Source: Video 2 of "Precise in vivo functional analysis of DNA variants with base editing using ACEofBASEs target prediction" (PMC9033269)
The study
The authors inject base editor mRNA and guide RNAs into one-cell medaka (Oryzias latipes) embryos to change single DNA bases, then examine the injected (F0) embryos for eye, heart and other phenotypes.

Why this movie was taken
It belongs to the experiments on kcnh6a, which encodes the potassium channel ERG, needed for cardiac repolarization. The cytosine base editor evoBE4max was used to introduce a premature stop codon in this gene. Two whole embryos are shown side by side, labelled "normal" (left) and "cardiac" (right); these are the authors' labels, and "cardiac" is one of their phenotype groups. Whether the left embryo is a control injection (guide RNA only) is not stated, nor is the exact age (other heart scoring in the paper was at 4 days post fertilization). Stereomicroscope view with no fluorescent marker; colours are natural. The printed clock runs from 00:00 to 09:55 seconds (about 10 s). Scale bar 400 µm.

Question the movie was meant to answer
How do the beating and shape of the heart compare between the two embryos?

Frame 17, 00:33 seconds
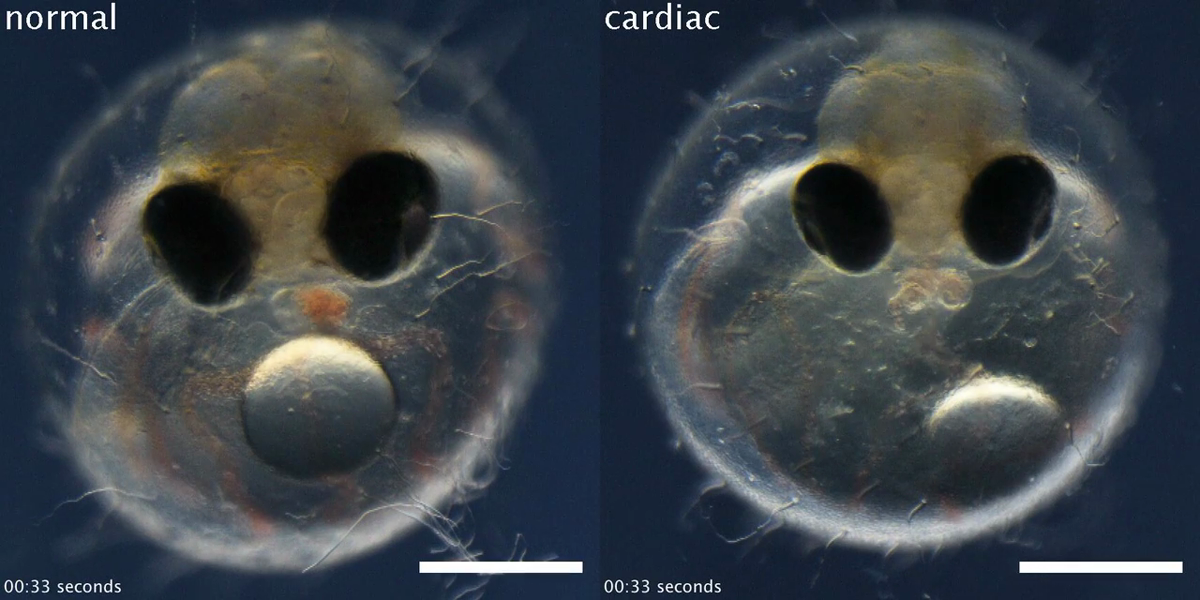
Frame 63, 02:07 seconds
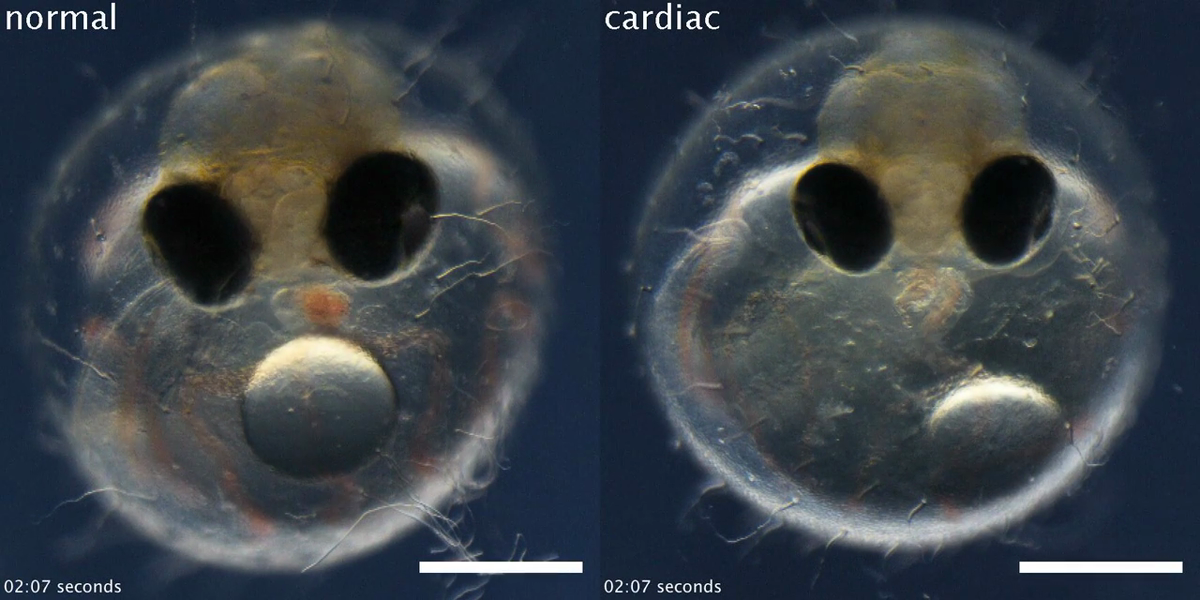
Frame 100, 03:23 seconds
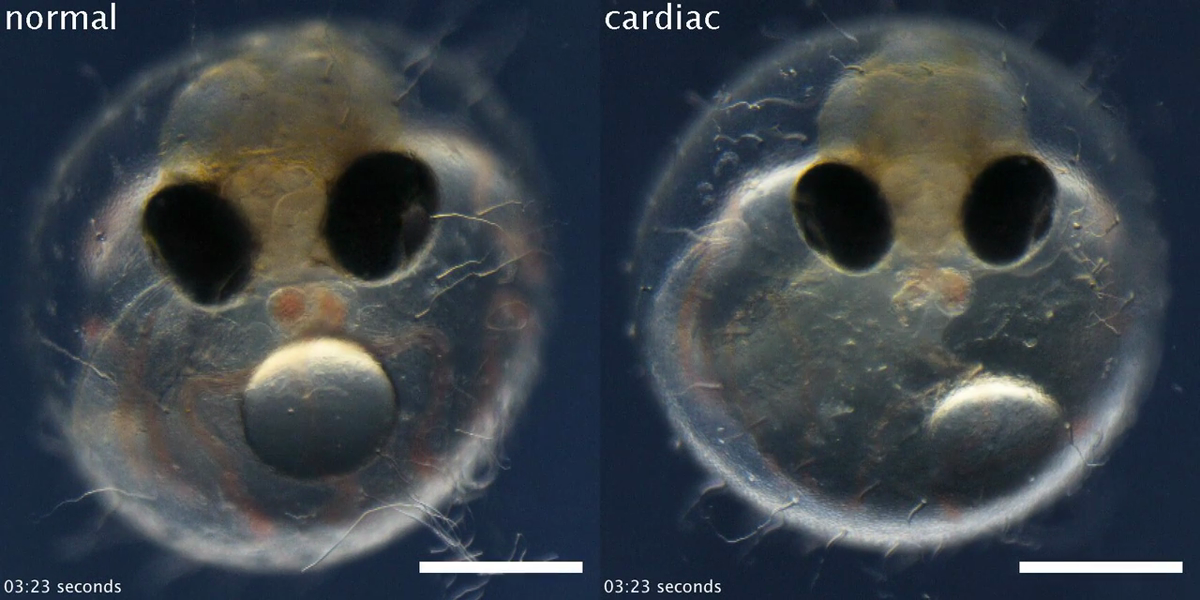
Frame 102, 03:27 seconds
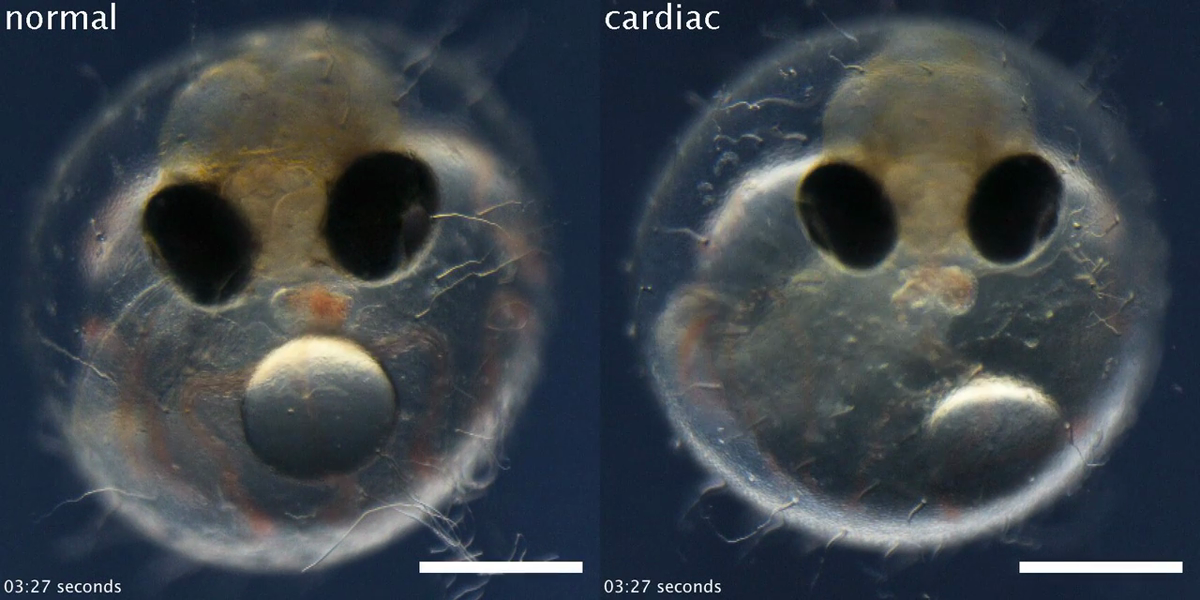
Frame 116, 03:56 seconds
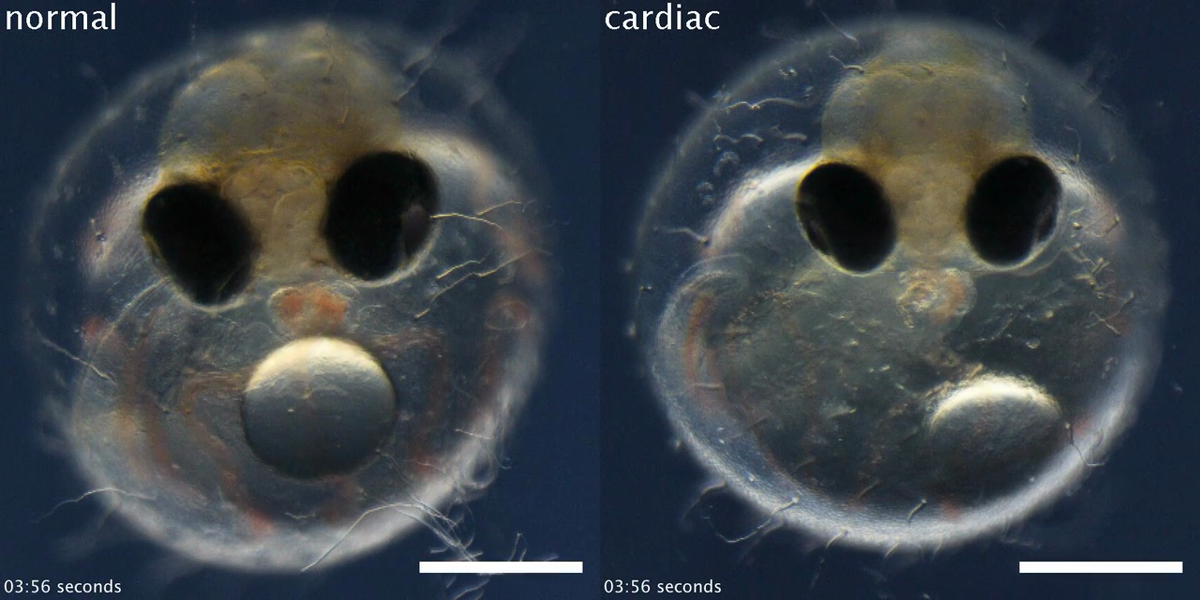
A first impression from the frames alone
Forward venous flow persists although no ventricular pumping is visible. The probable atrium fills and squeezes on every beat. The knot beside it gains only a faint blood tint and never shows the deep fill-and-empty cycle of the normal ventricle. Earlier notes nevertheless tracked red cells moving forward through the yolk veins at about 60-80 µm/s. Sustained venous return requires some net output. The inference is that the atrium may push blood through a passive, open ventricle, or that weak ventricular contraction is below what this view resolves. Failed ventricular repolarization is expected from complete ERG loss in zebrafish, but atrium-powered circulation is not explained by the background.

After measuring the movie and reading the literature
Blood still returns despite a weakly moving ventricle
In one medaka embryo whose main heart chamber barely moves after editing of a potassium-channel gene, blood still streams towards the heart in a yolk vein on every beat measured, which suggests but does not prove that the inflow chambers keep it moving.

The tests that would settle the mechanism (stopping the atrium, seeing the outflow, recording voltage or calcium in the ventricle) cannot be run on this movie. What can be asked is whether blood still returns to a heart whose ventricle looks almost still. In this one embryo it does.

After removing repeated images (128 of 293 are distinct), texture in the vein below the heart moves towards the sinus venosus at a median 67 µm/s. Net displacement is forward in 15 of 15 beats, and flow is slower just before atrial filling than at and after it in 16 of 16. Speed is the same before and after the yolk jolt. Shuffled frames, bare yolk and the tnnt2a silent embryo show no such flow. Only this vein counts: the left yolk area moves in mixed directions.

In 16 of 16 beats the sinus empties as the atrium reddens, the atrium then pales, and the pale knot gains a weak tint about 0.2 s later. Sway of the knot explains only 1.34 of 7.33 units of that tint. Redness varies six-fold less than in the normal ventricle beside it.

Three results weaken the step from this to a passive ventricle. The knot narrows 2-3% and pales exactly when a normal ventricle contracts, so weak contraction in a mosaic embryo is possible (about 0.35). My strain measure missed the normal ventricle's obvious cycle. And the Video 3 normal ventricle varies by only 8.9 units, so low redness change is not proof of arrest. Atrium and sinus driving flow through a near-passive ventricle remains the best reading (about 0.55), with the sinus possibly as important as the atrium. Video 3 shows no usable vein, so there is no repeat.

The paper's legend already reports ventricular asystole, and a silent ventricle is the known result of ERG loss in zebrafish (PMC7844309). What remains new is the measured venous return in one medaka editant. I found no mention of it in the passages read or in Figure 6 and supplements 1-4. It bears on the authors' suggestion that the collapsed R512G ventricle may follow from missing forces and directed flow. Here, with a stop codon intended in place of R512G, directed venous flow is present. That qualifies the suggestion and does not refute it. The primary zebrafish paper could not be opened and may describe circulation.

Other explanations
1. Weak residual ventricular contraction (mosaic F0 editing) helps or drives the flow: about 0.35. For: 2-3% narrowing and loss of red at atrial filling in 16 of 16 beats, the normal systolic phase; the paper's wording for its ABE8e embryos is "significantly reduced or complete loss". Against: the Video 2 legend says ventricular asystole; most motion is sideways.
2. Knot redness is regurgitation or optical shadow and not throughput: about 0.3, compatible with either driver (so it overlaps 1 and the main reading). For: knot pales as the atrium reddens, 16 of 16. Against: the sinus empties at the same moment in 16 of 16 and is the larger change.
3. Yolk contraction, movement or redistribution of a reservoir: about 0.08. For: only one vein was directional; the left yolk area was mixed; 10 s is short. Against: same speed before and after the jolt, and beat-locked in 16 of 16.
4. Image artefact: under 0.02. Duplicates removed; eye motion 0.4 px; shuffled and static controls negative.

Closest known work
PMC7844309 (nearest paper opened, passages): review; homozygous loss of zebrafish ERG gives a silent ventricle, knockouts pericardial oedema. Same: ERG loss with silent ventricle. Left as new: measured, beat-locked venous return in one medaka editant; the passages read do not report it.
PMC2040896 (Arnaout 2007, the primary zebrafish paper): tried, not available; it may already describe circulation.
PMC7912383 (opened, passages): vmhc and amhc are needed for contraction of their own chambers; no flow data in passages read.
PMC3936829 (abstract opening only): back-and-forth blood movement in normal early medaka hearts.
Seven searches (26-29, 32, 33, 37) found no measured venous return in an ERG-deficient fish; they cover open titles and abstracts only.

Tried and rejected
Duplicate frames as source of the pulsing (removed, still there). Frame-102 jolt as driver (flow equal before and after). Timing as a test of active versus passive knot motion (uninformative). Knot sway as the whole cause of its redness cycle (1.34 of 7.33 units). Strain as proof of an inert knot (missed the normal ventricle). Redness as a test in Video 3 (normal ventricle only 8.9 units). Left yolk motion as a second flowing vein (mixed directions). A speed ratio to the normal embryo: correlations r 0.2-0.3 and estimates of 64-286 µm/s, so no ratio is claimed.

